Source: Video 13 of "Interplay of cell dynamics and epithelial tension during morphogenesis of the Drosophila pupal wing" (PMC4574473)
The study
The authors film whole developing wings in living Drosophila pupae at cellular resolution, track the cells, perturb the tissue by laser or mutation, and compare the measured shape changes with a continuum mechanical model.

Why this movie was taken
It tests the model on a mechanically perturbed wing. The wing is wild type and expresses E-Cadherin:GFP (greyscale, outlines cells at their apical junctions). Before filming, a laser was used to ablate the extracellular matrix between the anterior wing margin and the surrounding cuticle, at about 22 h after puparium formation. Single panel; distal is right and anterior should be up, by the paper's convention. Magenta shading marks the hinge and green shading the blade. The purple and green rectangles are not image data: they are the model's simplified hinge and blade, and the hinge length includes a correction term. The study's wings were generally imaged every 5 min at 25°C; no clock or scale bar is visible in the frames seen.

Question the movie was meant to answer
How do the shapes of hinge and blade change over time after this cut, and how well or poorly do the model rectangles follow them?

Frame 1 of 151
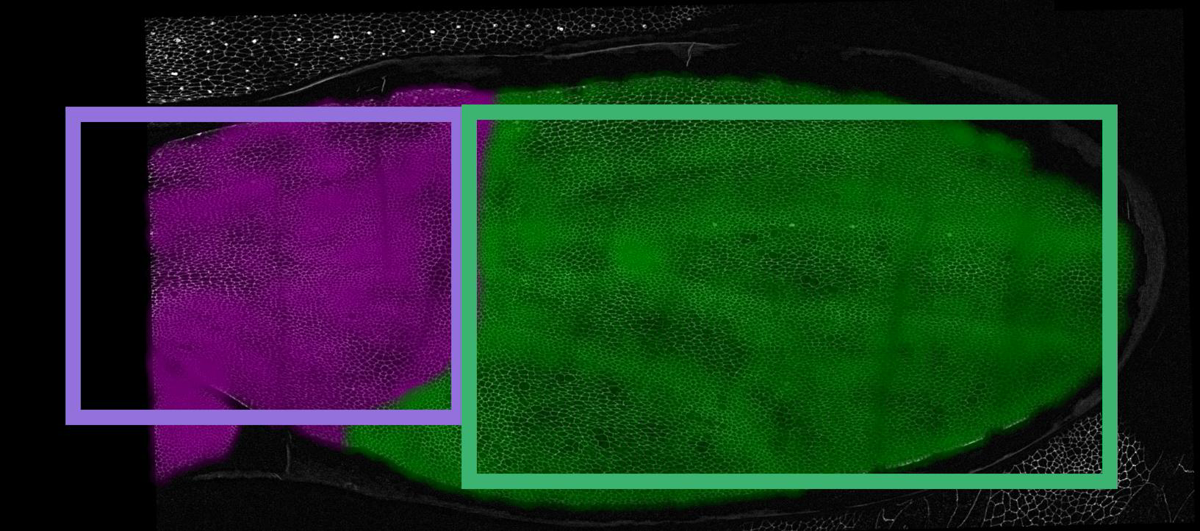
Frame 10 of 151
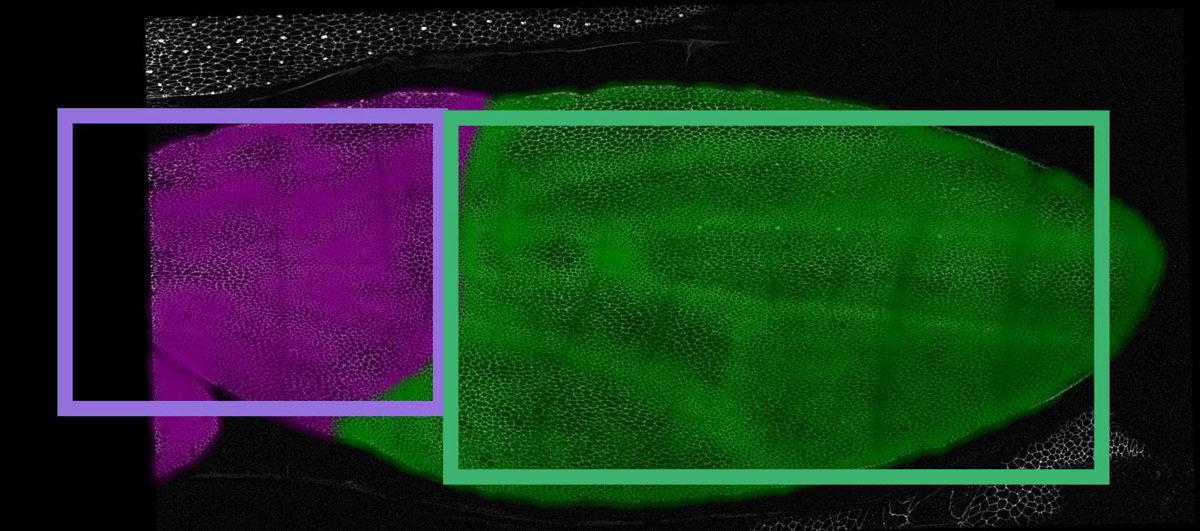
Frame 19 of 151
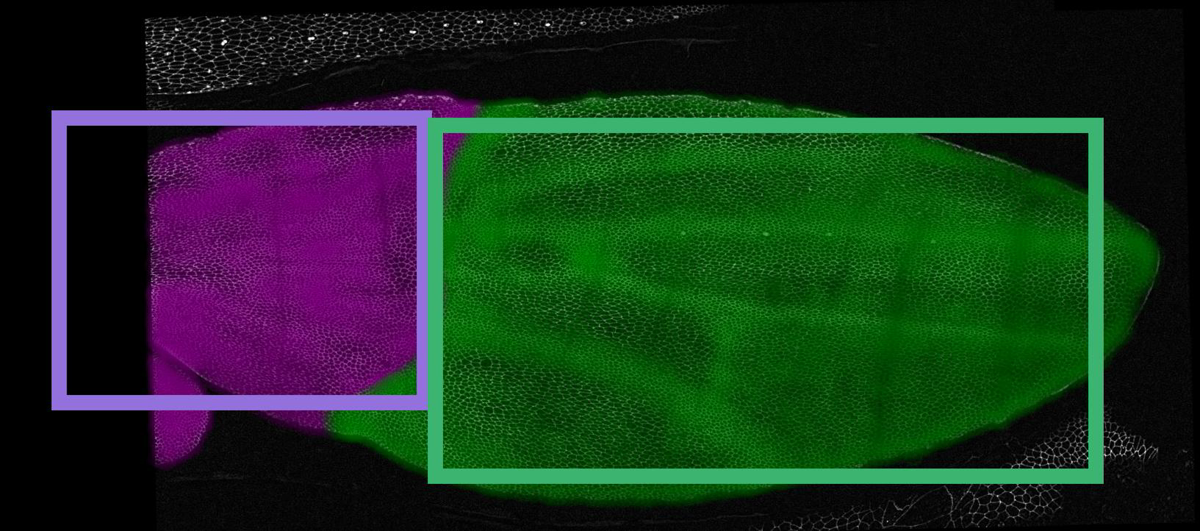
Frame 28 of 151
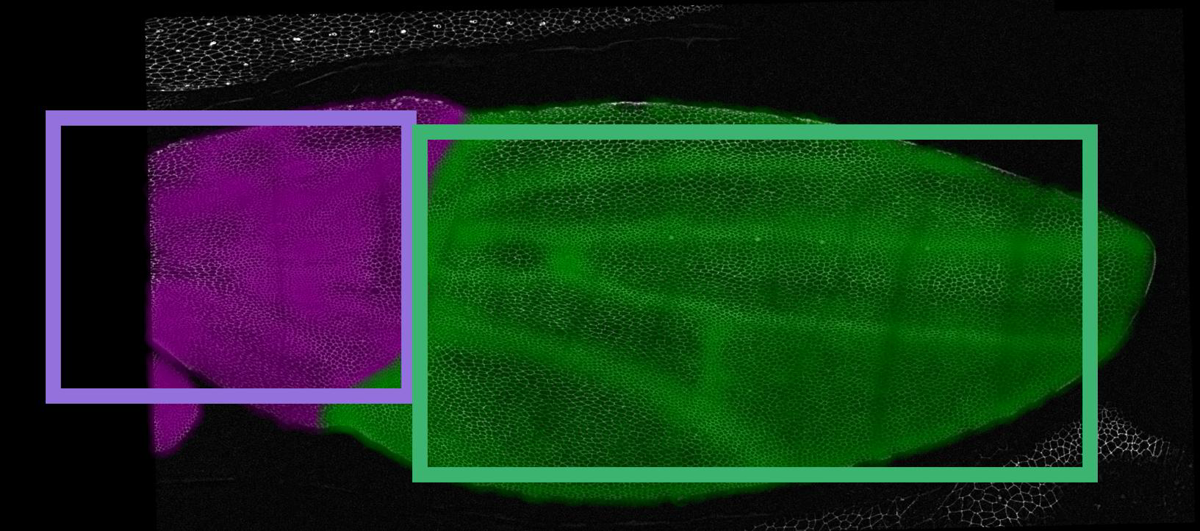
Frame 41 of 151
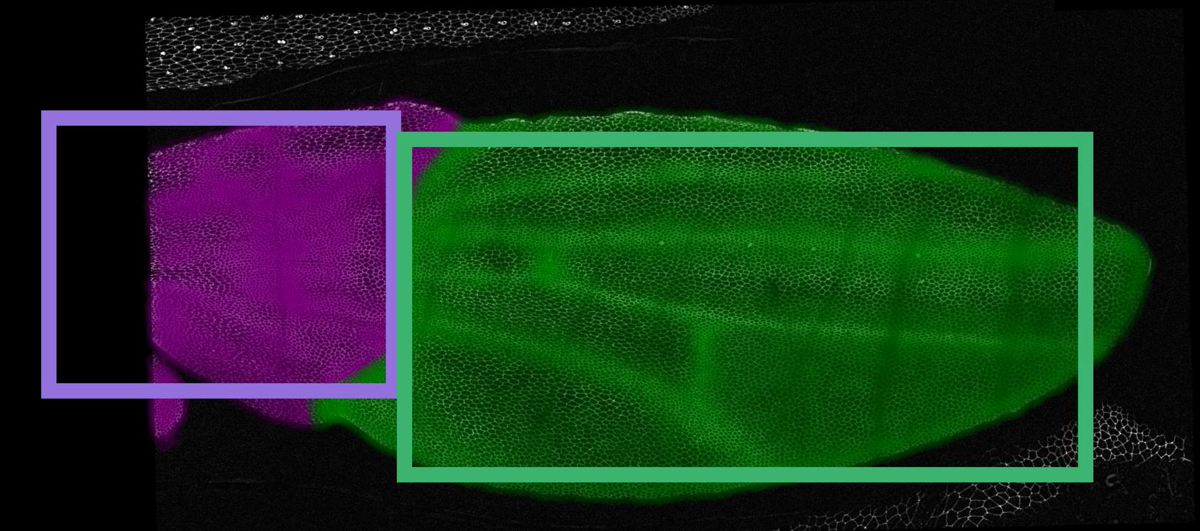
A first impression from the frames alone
The model hinge loses about a quarter of its area while some visible proximal hinge cells seem to enlarge. The summary's hinge changes (about 16% shorter, 9–10% narrower) multiply to about 24% area loss, while the blade loses under 3%. The two regions therefore deform in different modes: mostly area contraction in the hinge and nearly pure shear in the blade. In the close-ups, however, proximal and posterior patches go from fine or elongated outlines (frames 1–30) to larger, rounder polygons (from about frame 71), while the adjacent central band becomes smoother and too fine to resolve. Inference: compaction may be concentrated in the band, with neighbouring hinge cells passively expanding or relaxing. This sharpens the patterned-hinge idea, because neighbouring hinge cells may change area in opposite directions. Folding, depth changes, cell loss or inflow of other cells at the imaging edge could look similar.

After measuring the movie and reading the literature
Hinge shrinks everywhere tested; "enlarging" cells are newcomers
The base of the fly wing does lose about a quarter of its area after the cut, but the neighbouring cells that seem to grow are largely different cells that slid into view: all 32 interior patches of hinge tissue followed through the movie shrank.

What could not be tested comes first. Single cells were not tracked, surface tilt was not corrected, and there is no myosin or recoil signal here. Tissue patches were followed instead, in one anterior-cut wing.

The first half of the observation holds. From frame 1 to 147 the hinge rectangle becomes 15.5% shorter and 9.5% narrower, losing 23.5% of its area, while the blade lengthens 9.6%, narrows 10.7% and loses 2.1%. The hinge mainly shrinks and the blade mainly shears. This is no model prediction: the observed hinge contraction is imposed on the model, and the rectangles preserve measured area. The paper plots a small blade area change and little hinge shear for this wing. Wild-type and distally cut wings also show hinge loss with near-conserved blade area, 2 of 2 opened.

The second half confuses place with tissue. In a fixed proximal-posterior window, area per detected cell rises by about a third by frame 72. Traced back, none of that tissue was in the window at the start; it already had cells of nearly the same size (32.9, then 33.9 px2), and its own area fell. The posterior window tells a similar story, with 13% of its tissue there from the start and a 6% rise per cell that I cannot separate from counting noise. The other two of four fixed windows did not show enlargement.

Across the interior hinge, 32 of 32 tiles shrank in both optical flow and block matching, and none expanded. The same trackers report expansion in a blade region, so expansion would have been seen. On a finer grid with one tracker, about 7% of hinge points do exceed the expansion threshold, many in the anterior marginal strip, which the tiles do not cover.

What remains is that contraction is uneven. The bright band loses over half its projected area and the distal-posterior border nearly half, while mid-proximal tissue almost holds its area. Why is untested: in the band, detected cells halve while area per cell stays flat near the resolution limit, so extrusion, undercounting and turning out of the projected surface stay open. Wild type has similar strong contraction spots; the distal-cut map is weaker and patchier.

TissueMiner already maps cell area in this tissue and notes small proximal hinge cells. The figure for this perturbation, Figure 8 supplement 3, covers blade shear only. A contraction map of one hinge is left as a descriptive extra. The anterior strip that gains projected area is better treated as possible tilt until depth is measured. The reader's own refutation, different cells moving into the patch, is met for the clearest window.

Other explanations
1. Proximal and posterior hinge tissue passively expands as the band compacts: about 4%. Against: 0 of 32 tiles expand, 32 of 32 shrink. For: weak, namely mid-proximal tissue nearly holds its area, and 3 of 4 same-tissue windows show a 2-6% transient rise in area per cell.
2. Folding or turning out of the projected surface exaggerates band compaction: about 40% that it contributes. For: detected cell number falls with flat area per cell. Against: a fine lattice stays visible, and a similar bright band forms in WT. Not testable without depth.
3. Shading and compression make the band look smooth: about 80% that it contributes; small cells are visible in unshaded Video 8.
4. Tracker error at the dark seams: unlikely as main cause. The two trackers correlate at 0.95 over 32 tiles and agree on sign in all, though they share the same pixels and a seam could bias both.
5. The length correction creates the area loss: unlikely. Visible magenta area falls 38%, though part of that is tissue leaving the field; tracked tissue also contracts.

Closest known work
Nearest: PMC4946903 TissueMiner 2016 (opened, passages): maps cell area at 22 and 31 hAPF and states that cells in proximal hinge and veins are smaller at the end. Same: small hinge cells in a spatial pattern. Differs: a cell-area state, not tracked area change after an anterior cut.
PMC4574473, source (opened, passages): hinge contraction and near-constant blade area in this wing; no intra-hinge area map seen.
PMC4811803 (opened, passages): patch-tracked pupal-wing deformation maps, heterogeneous. Differs: unperturbed wing; the passages returned do not discuss hinge area.
PMC10843330 (opened, passages): regional hinge and blade shear; hinge contracts and pulls the blade.
PMC7617321 (opened, passages): hinge contraction as tension source, distal blade imaged.
Left as new: only the uneven 32-tile contraction map in one cut wing, a descriptive detail.

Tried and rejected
First cell detector undercounted the bright band; replaced. Fixed-window comparison rejected as evidence of growth. Spectral size proxy noisy: it falls in most patches but rises in mid-proximal (19.7 to 21.3) and anterior strip (24.0 to 25.5), which is against uniform shrinkage per cell. A first run of the tile test over three wings returned no output; rerun for Video 8 only, so tile counts for Videos 5 and 9 do not exist. Video 9 map is patchy (26% of hinge points above +0.05; points lost near seams). Video 5 lower-left values mix in a separate lobe. Frames 147 and 151 have identical rectangles and mask areas; nothing is claimed after 147.
Correction to my first version: "area per cell rises in no tracked patch" was too strong; small mid-movie rises exist.

